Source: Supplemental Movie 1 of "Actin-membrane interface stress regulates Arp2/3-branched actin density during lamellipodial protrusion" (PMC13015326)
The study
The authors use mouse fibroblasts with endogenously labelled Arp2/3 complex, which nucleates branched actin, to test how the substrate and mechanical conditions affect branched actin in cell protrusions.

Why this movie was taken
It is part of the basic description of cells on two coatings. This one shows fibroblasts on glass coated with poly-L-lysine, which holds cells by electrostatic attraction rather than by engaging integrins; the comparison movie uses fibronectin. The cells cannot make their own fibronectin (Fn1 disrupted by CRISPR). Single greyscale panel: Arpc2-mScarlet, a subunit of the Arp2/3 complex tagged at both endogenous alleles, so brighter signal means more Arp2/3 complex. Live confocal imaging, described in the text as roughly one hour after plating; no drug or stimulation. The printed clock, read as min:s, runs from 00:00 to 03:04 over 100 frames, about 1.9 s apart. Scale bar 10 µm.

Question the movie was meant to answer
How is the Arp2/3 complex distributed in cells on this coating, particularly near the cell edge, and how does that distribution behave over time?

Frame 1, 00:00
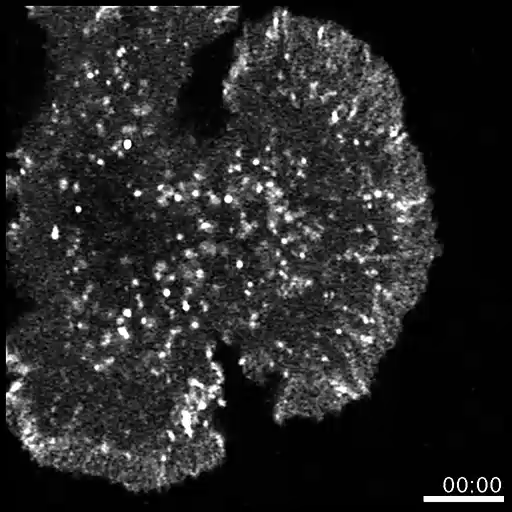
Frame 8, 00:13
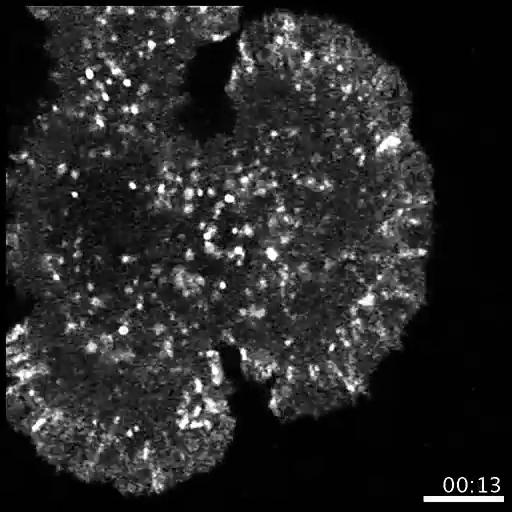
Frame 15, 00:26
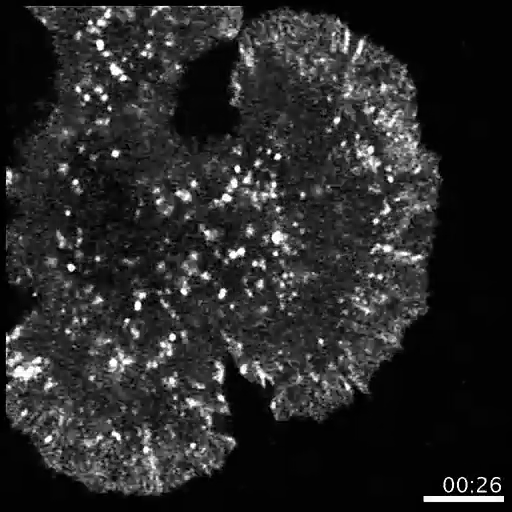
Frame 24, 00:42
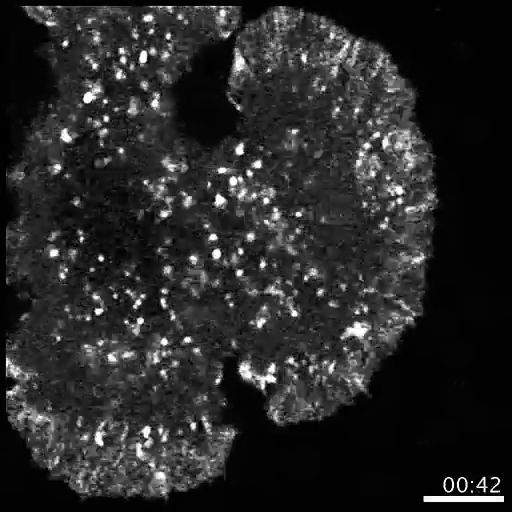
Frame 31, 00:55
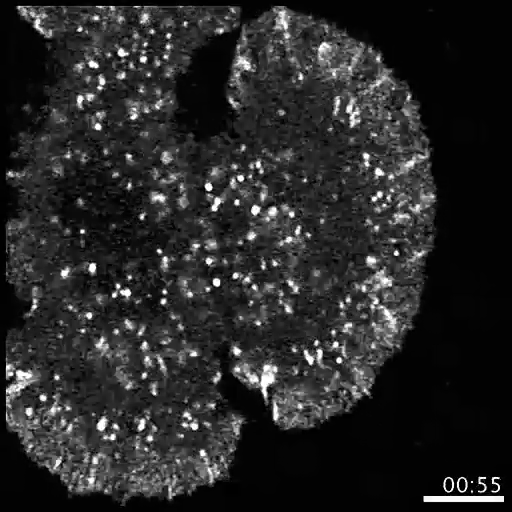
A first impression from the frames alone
Arp2/3 profile is a plateau followed by a decline, not an exponential decay from the edge. Seen, from the notes' measurement: the signal is nearly level from about 0.5 to 4 µm behind the margin and fades by about 9 µm. At 0.2-0.35 µm/s, the plateau corresponds to roughly 11-20 s of travel. Inference: if Arp2/3 loaded only at the membrane and dissociated at a constant rate, the profile should fall continuously from the edge. A plateau suggests delayed release (branch ageing before debranching), continued loading inside the zone, or slowing and compaction that offsets loss. The zone depth could then read out flow speed multiplied by branch lifetime, giving a testable reason for the coating difference.

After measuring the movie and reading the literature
Level Arp2/3 band in one cell
In one poorly adhering cell, a protein complex that branches actin stays level for about four micrometres behind the edge before fading; slowing and crowding of the inward-moving network explain part of this, and it is unproven whether the branches also release the complex with a delay.

What could not be tested comes first: movie 1 has no thickness marker, no bleached stripe and no branch lifetimes, so the cause of the plateau is not shown.

The level band itself is seen in one cell. Along the right lobe's margin Arpc2 is level from about 1.25 to 4.25 µm, then fades by 10-11 µm. By a stated criterion 29 of 40 sector-time blocks are level, 10 rise inward and 1 falls. The lower lobe is roughly level too, after a small edge peak. Fewer than 1% of pixels are clipped, and a synthetic exponential stays exponential through the same outlines.

It is not general. None of four other PLL movies shows it clearly: movies 7 and 9 mostly peak at the edge, movie 3 is confounded by thickness, and movie 5 has no scale. The paper's 16-cell average falls gradually. Nor is the shape unrecorded: one of two PLL example cells at 60 min in Figure 3 Supplement 2D has a plateau of about 3 µm that becomes a sharp peak as the cell spreads. The plateau may therefore belong to poorly spread cells, an inference from few examples.

The first reader compared it with loss at steady travel. Travel is not steady: flow falls from about 0.39 to 0.17 µm/s with depth, and inward flow converges. Together they would crowd the network by about 28% between 2 and 4.25 µm. If thickness is constant, a level signal therefore means that Arp2/3 is already being lost, with no net loading needed beyond about 2 µm.

This explains part of the mean profile, not all. Constant loss with measured flow still fits worse than a delay in 8 of 8 sectors, though clearly so (over two-fold) in only 4, and the delay has one more parameter. The remaining mean delay is 6.5-8.5 s. Against my reading, flow correction hardly helps the median profile, where a delay at constant speed fits best. Apparent loss is also slightly negative at 1.25-1.75 µm, from edge blur or local loading.

Thickness is a serious rival. In movie 3 the WAVE1 proxy doubles inward while raw Arpc2 stays level or rises, and their ratio falls beyond 2 µm.

Inside this lobe depth follows flow speed (Spearman 0.84, 16 dependent regions). Between coatings a fixed lifetime fails: flow differs about 1.6-fold, width about 5-fold. Clock and kymograph bars disagree, so absolute seconds may be off by about 1.6-fold.

Transport with loss is known (PMC9252579). What is left as new is the flow-gradient measurement in this lobe; delayed release remains possible and unproven.

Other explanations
1) Delayed release (branch ageing), about 20% as main cause. For: the mean profile keeps a 6.5-8.5 s delay after flow correction, 5.4-9.3 s by sector. Against: thickness unmeasured; with a free background the median delay moves between 5 and 9 s, and in that 5 s case it does not improve the fit (2.2 against 2.2).
2) Loading inside the zone, about 20% as contributor. For: some streaks seem to begin inside the edge in kymographs, though narrow rays can be entered from the side; 10 of 40 blocks rise inward; apparent gain at 1.25-1.75 µm. Against: corrected flux falls everywhere beyond about 2 µm, so no NET gain is needed there; gain masked by loss is not excluded.
3) Thickness or cytosolic signal, about 40% as contributor. For: in movie 3, 1 cell, WAVE1 (a rough volume proxy) rises from 62 to 133 between 2 and 10 µm while Arpc2 stays level or rises, and Arpc2/WAVE1 falls from 0.92 to 0.41. Against: that ratio is itself level at 1-2 µm, and WAVE1 is not inert.
4) Ruffles and folds: the supplement's SEM shows folds and filopodia on PLL; could brighten the zone; untested here, about 20% as contributor.
5) Averaging of different widths or misalignment, under 10%: single blocks are level and the synthetic exponential survives.
6) Saturation or display scaling, under 10%: under 1% of pixels clipped, but gamma and bleach correction of the movie are unknown.

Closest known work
Nearest: PMC13015326 (source, opened): the same cells; Figure 3 Supplement 2D(i) already plots a plateau-then-fall scan on PLL, uninterpreted. Left as new: the measured inward slowing, the flow-corrected loss analysis, and the depth-speed relation inside one lobe.
PMC9252579 (opened, passages): lamellipodium model with branching near the edge, debranching 0.1/s (keratocyte) and Arp2/3 narrower than F-actin. Same transport-and-loss idea and similar loss rate; no Arp2/3 plateau found in passages read.
PMC2654150 (opened, passages): XTC cells on PLL; says Arp2/3 association is concentrated in a narrow edge area. No plateau in passages read.
PMC13348673 (opened, passages): purified branches; ADP-Pi state about 30-fold more stable, Pi release 0.2/s (abstract); aged branches detach as a single exponential. Makes a delay plausible, but not in cells. Branches aged 4 or 30 min behaved alike.
PMC2535565 (abstract only): fast lamellipodium and slow lamellum flow, so inward slowing is known.

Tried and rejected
First velocity estimate gave about 0 near the edge because static structure dominated; replaced. First movie 3 alignment blurred the edge; replaced by the WAVE1 peak. Block test in a check crashed; rerun with two time halves. Movie 5 profile dropped: no scale bar. Flow times one fixed lifetime as the reason for the coating difference rejected from Fig 1D-E. Withdrawn on rechecking: the 0.1% saturation figure, "about half explained" by flow (true only for the mean profile), and "the plateau is nowhere in the paper".

